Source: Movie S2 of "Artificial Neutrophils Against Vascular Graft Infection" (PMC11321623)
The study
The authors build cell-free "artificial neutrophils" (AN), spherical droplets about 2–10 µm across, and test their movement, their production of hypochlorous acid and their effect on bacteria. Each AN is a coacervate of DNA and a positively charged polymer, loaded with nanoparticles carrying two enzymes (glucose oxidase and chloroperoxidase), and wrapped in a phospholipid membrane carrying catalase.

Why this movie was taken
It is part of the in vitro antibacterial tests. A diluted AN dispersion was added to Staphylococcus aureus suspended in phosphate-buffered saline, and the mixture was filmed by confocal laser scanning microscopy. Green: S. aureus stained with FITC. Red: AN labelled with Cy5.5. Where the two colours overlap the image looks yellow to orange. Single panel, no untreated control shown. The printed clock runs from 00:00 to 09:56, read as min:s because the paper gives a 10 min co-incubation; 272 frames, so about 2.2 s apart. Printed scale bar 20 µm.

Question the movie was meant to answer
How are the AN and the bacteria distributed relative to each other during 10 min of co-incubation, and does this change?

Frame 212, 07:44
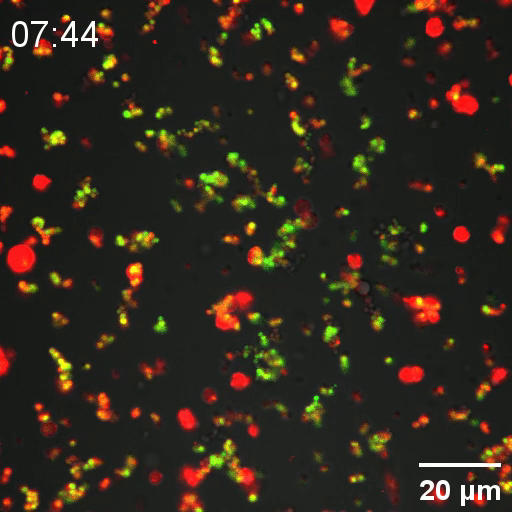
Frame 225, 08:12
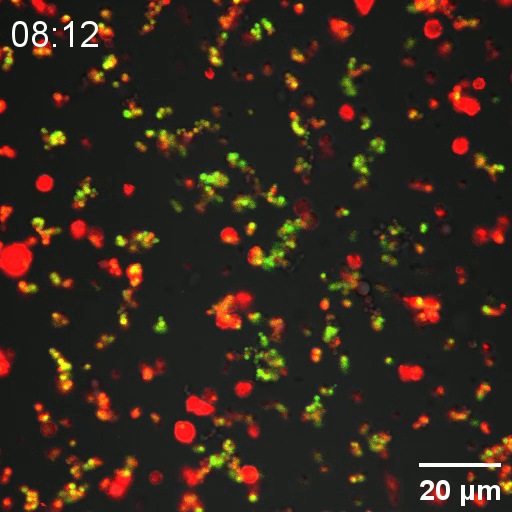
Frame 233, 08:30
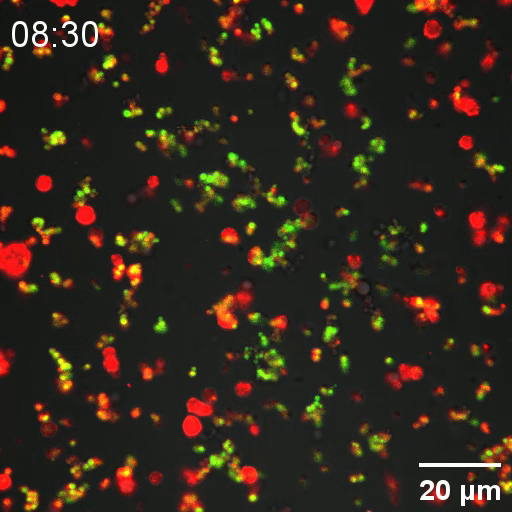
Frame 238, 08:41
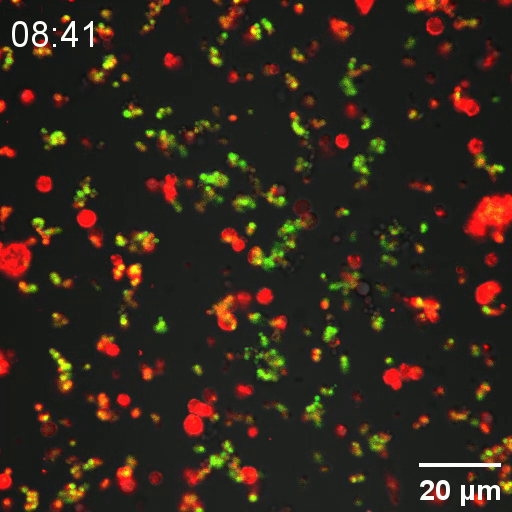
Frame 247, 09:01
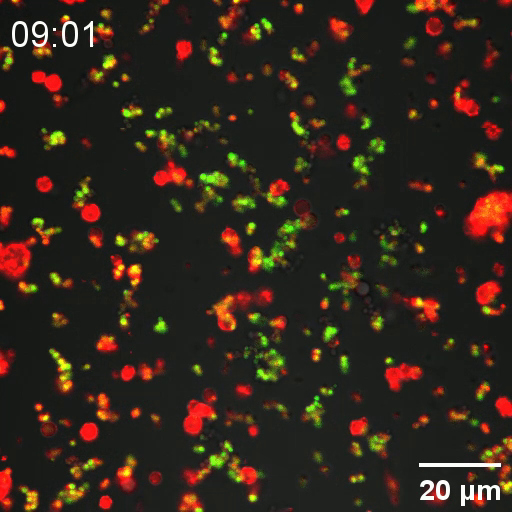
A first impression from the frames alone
Filled AN become mottled or hollow after they settle. Seen: the large left-edge AN is nearly uniform at 07:44 and coarsely patchy later; other filled AN go from bright-centred to bright-rimmed. The detection step near 08:23 unmasks part of this, but the contrast deepens afterwards. Inference: vacuoles could form as salt, pH or enzyme products change the DNA-polycation balance, or core could leak. The dim rimmed residents may be the end state of this ageing, giving a life cycle of filled, mottled, then rimmed.

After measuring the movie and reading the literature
Filled droplets look hollow as their dye fades
Artificial neutrophils that settle as solid red discs later look patchy or ringed, mostly because over-bright images become readable as the dye fades and the red signal drops twice; in 3 of 7 measured droplets the core also faded slightly more than the edge, for an unknown reason.

What cannot be tested comes first: no AN was imaged unsaturated from landing, and no control movie resolves AN interiors. Cause is therefore inferred.

Artificial neutrophils (AN) that land late arrive as solid red discs, and several look patchy or ringed a minute or two later. The change is individually timed, and two AN dim before any red drop, so it is not one global event.

The first reader proposed ageing, through vacuoles or a leaking core. Much of the look has a plainer source. At frame 212, 76% of the left-edge disc is at or above 250 of 255, which would hide any pattern. Red alone then drops at frames 230 and 235, and each AN fades at about 0.4-1.7% per frame, overlapping the median 1.0% of 101 resident objects early in the movie. I infer photobleaching.

If a fixed pattern is only being uncovered, core and rim pixels that never clip should fade alike. They do in 4 of 7 AN, including the left-edge AN on which the finding rests (ratios 0.97-1.02). In 3 of 7 (top right, one upper left, one lower centre) the core lost an extra 4-18%. An artificial 20% core loss was detected in all 7. So "the contrast deepens afterwards" holds for a minority, and modestly.

Other results also count against pure unmasking. Back-extrapolation underestimates earlier brightness in left edge, top right, g24, UL31 and b32, so their early dimming was steeper. Late residents do not fade. The paper's Cy5.5 image shows evenly filled AN. Because the dye sits on glucose oxidase inside ZIF-8 nanoparticles, a real effect would be cargo loss or movement, not necessarily hollowing. Focus drift could also make small core/rim differences, although the transmitted outline does not grow.

No growing vacuole was seen. The life cycle is not shown: no filled AN was followed into the dim-rim class, dim-rim AN exist at frame 1, and one lies beside filled AN in Fig. 2G.

The paper does not discuss this, though Fig. 4F contains the filled and mottled left-edge AN. The nearest work opened is a review in which PDDA coacervates hollow out under added agents or light-driven polymerisation. What could be new is only the small core loss in 3 of 7 AN. Unsaturated imaging from landing, at two laser powers, in PBS and water, would decide. I score the finding as mainly an imaging artefact, with about a one-in-four chance of real cargo loss.

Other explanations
1. Real loss or redistribution of labelled cargo from the core, as the main cause: about 25%; as a minor addition in some AN, more likely. FOR: 3 of 7 AN above; TR does it before any red drop; steeper early dimming; even filling in Fig. 2G. The dye is on GOx inside ZIF-8 nanoparticles, not on membrane or scaffold, so this need not mean a hollow droplet. Phosphate attack on ZIF-8, or salt weakening the core, is inference and untested. AGAINST: 4 of 7 AN show none, including the left-edge AN.

2. Focus or settling: about 10%. FOR: green sharpness drifts (DoG about 13.7 to 12, then 13.4); resident rims blur; this could also make the small extra core loss in 3 of 7. AGAINST: a cap-to-equator passage should enlarge the disc, but the transmitted ring stays at 8-8.5 px in UL34 and b32 and shrinks slightly in UL31 and TR.

3. Growing vacuoles: about 5%. Known in related droplets, but no inclusion was seen to grow, move or burst. Texture in the transmitted channel is unreliable under bright colour (by eye). No glucose is mentioned for this co-incubation.

4. Filled-mottled-rimmed life cycle: 0 AN were followed into the dim-rim class. Dim-rim AN exist at frame 1 and one lies beside filled AN in Fig. 2G.

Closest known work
NEAREST, opened in part: PMC12462236, a review of coacervate vesicles. Same: PDDA coacervates hollow out. Differs: polyoxometalate, SDS or light-driven polymerisation triggers, and demonstrated lumens; here DNA/PDDA in lipid, in PBS, and only a 4-18% extra core loss in 3 of 7 AN. That small loss of enzyme-nanoparticle dye is all that would be new.

PMC10275875, opened in part: vacuoles grow and pop in DNA nanostar droplets under restriction enzymes, over tens of minutes; no PDDA or lipid.

PMC9908939, opened in part: composition change with slow response nucleates dilute droplets in condensates, more in larger ones; PolyA-RNA/PEG and stress granules.

Not opened, listings only: PMC9648341 (buffers release metal from MOFs); PMC10870063 (protein coacervate to vesicle-like compartment).

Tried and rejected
Lo/hi contrast selected at the end of the movie seemed to deepen in the left-edge AN (0.68 to 0.48, frames 240-272); rejected because the selection is biased and bright pixels clip. The first early-selected test was also flawed: its low slopes in UL31 and UL34 can come from noise and movement, so it was replaced by split selection, a positive control and re-registration. Lo/hi thirds in UL34 came out at 1.21 even with the injected loss, so that statistic was dropped for core/rim. Rising CV was rejected because of clipping. Transmitted texture was not used. Automatic blob tracks were only used to find AN. Trackers d21, e26, f35 and h20 (merging, small or asymmetric) were excluded, leaving 7 of 11 hand-seeded AN. A single global event as the sole cause was rejected.

